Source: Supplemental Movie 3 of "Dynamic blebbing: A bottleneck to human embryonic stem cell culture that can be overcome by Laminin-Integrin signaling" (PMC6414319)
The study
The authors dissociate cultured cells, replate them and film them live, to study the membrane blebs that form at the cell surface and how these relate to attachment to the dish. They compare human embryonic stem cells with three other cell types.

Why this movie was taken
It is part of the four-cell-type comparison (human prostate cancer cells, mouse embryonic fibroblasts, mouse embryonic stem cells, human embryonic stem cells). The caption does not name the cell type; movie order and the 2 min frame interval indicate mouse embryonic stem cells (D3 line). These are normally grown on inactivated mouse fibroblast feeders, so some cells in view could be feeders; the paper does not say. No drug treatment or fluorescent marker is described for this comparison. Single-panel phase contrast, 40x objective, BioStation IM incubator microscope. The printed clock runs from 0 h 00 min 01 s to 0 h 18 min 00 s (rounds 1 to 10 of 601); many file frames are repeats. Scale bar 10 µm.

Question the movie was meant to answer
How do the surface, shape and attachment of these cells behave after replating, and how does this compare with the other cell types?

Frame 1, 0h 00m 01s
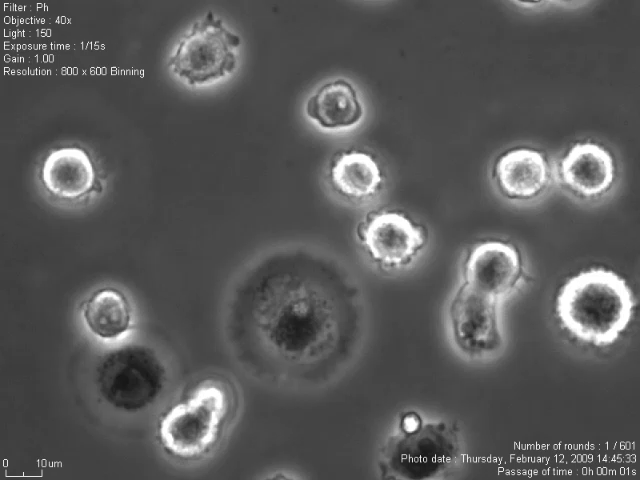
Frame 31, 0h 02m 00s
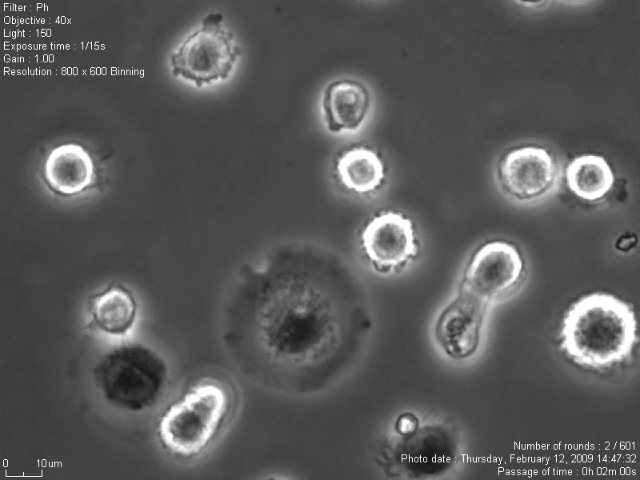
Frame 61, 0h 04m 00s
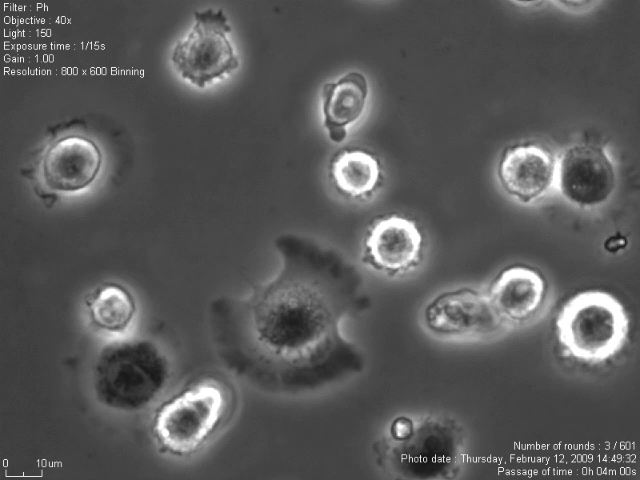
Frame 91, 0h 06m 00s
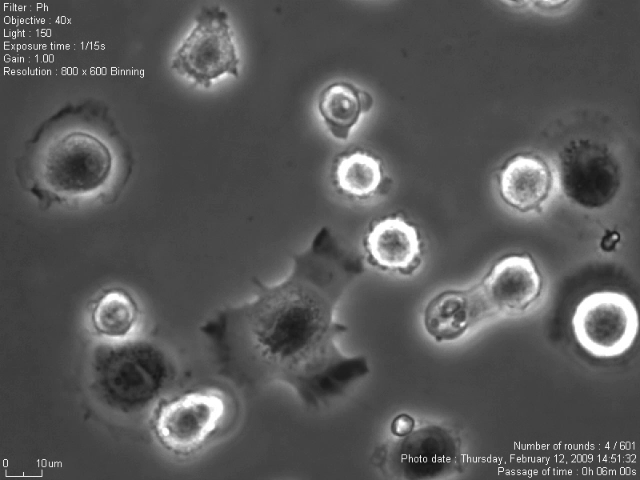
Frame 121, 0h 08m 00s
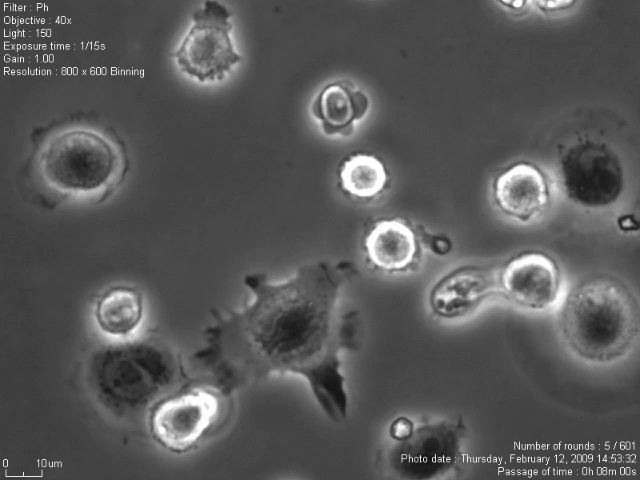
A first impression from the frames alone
Cells that stay round and change their surface also stay in place, so they may be anchored. Seen: these three cells change knobs, bulges and flaps for 18 min, yet their centres stay within roughly 3 µm and their mutual spacing is almost constant. In the same field, the joined pair's granular half swings widely and a round cell drifts in from the edge. Inference: these cells may hold a small contact under the body, so roundness and bleb-like projections need not mean lack of attachment. This matters for the movie's question, because the earlier notes treated round cells as weakly attached.

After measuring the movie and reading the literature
Round blebbing cells that hold their place
Three of three named cells, replated and still round with changing surfaces, stayed within about 3 µm for 18 minutes; this fits the known first stage of attachment, but no contact with the dish was seen and staying put in still medium does not prove one.

Freshly replated cells are round at first, and many bleb. The first reader noticed three that keep changing their surface but stay in place, and suggested they are held by a small contact under the body. The deciding tests, gentle flow and contact imaging, cannot be run on this file, and I found no verified unattached cell for comparison.

The observation holds for 3 of 3 named cells. Over ten distinct images the upper, lower and lobed cells stay within about 2.9, 2.6 and 2.6 µm of their start, and their spacing varies by 3-4 µm. A second method agrees for the two round cells where it works. Background specks are still, and the same tracker finds the joined pair's round body moving about 16 µm.

The inference is weaker. A smooth free sphere should wander 5-12 µm at the median. For a 6 µm radius the chance of staying within 2.9 µm is 0.02-1.3%; for a 10 µm effective radius, allowing for knobs, it is 0.5-6.9%. The cells are probably slowed, but the upper one's displacement keeps growing, and coat friction or non-specific sticking could contribute. The lower cell dims and gains a crowded rim from about 12 min, which I read as the onset of spreading. That is clear in 1 of 3 cells, possible in the upper cell and not seen in the lobed one.

Other movies speak against position as a marker. In Movies 1 and 2 only 2 of 8 round cells stayed within 3 µm, and some that moved farther then spread, including one that moved about 6 µm. In the main movie a large round cell moved 5.6 µm and then spread. In Movie 4, 2 of 2 selected smooth cells stayed still. The reader's contrast also fails, because the swinging pair is two joined bodies beside a spreading cell.

My best reading is ordinary early attachment (about 65%), with unattached cells resting in still medium as the main rival (about 28%). The contact and its nature are untested.

The source paper reports blebbing before attachment and scores the two as separate classes by morphology; it shows no positions or contacts in what I read. The general idea is established: TIRF of mouse embryonic fibroblasts shows blebbing cells making initial contact under the body, with small transient forces, and adhered mesenchymal stem cells are roundish at 10 min. What is left as new is three position tracks in cells of uncertain type. The useful caution is that shape alone, or stillness alone, does not tell a resting cell from one with an early contact.

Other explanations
1. Unattached cells resting in still medium, slowed by friction of knobs or coat or by non-specific sticking (about 28%). For: no flow; the diffusion test is only modest at larger effective radius; 2 round cells that moved about 6 µm (large right cell; Movie 1 cell c) then spread, so movement does not separate the classes. Against: 3 of 3 lie below the free median.
2. Held by neighbours or strands, not the dish (about 5%). For: the lower cell ends touching the spread cell and nearly the upper cell. Against: visible gaps in the first 8 min.
3. Artefact of drift, tracking or repeats (about 2%). Against: fixed specks and moving neighbours in the same images.
The first reader's contrast (swinging pair, drifting cell) is not a valid free-cell control: the pair is two joined bodies beside a spreading cell.

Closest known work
Nearest, opened: PMC2581916. Mouse embryonic fibroblasts on fibronectin, bright field plus TIRF: early phase P0 is initial contact with non-apoptotic blebbing, the contact lies under the body, and pillars show small transient forces. Same: a blebbing cell with real contact before spreading, measured directly. Differs: fibroblasts; here probably mESC or feeders, and indirect evidence only.
PMC7312511 (opened): most adhered mesenchymal stem cells are small and roundish at 10 min and spreading by 20 min; hyaluronan coat aids early adhesion. Differs: no blebbing in passages read.
PMC6310885 (abstract only): fast and slow phases of fibroblast spreading.
PMC6414319 (source): blebbing then attachment.
Left as new: only position tracks of three cells of uncertain type.

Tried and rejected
First tracker with small minimum radius locked onto ring edges; only the upper track was sound. Low-threshold masks merged neighbours (main movie); joined pair and upper-right cell failed; the pair track of a check sat between the bodies and was replaced. Early tracks in Movies 1 and 2 locked onto edges and were replaced. My earlier statement that Movies 1 and 2 repeat the finding rested on picked cells and was withdrawn after counting 8 cells. My earlier diffusion range (0.03-2.6%) used radii up to 8 µm only and was widened. Dark discs in Movie 4 moved 4.8 and 8.2 µm but are unidentified, threshold-dependent, and specks there suggest about 1 µm drift. Movies 6 and 7 rejected as unattached controls.

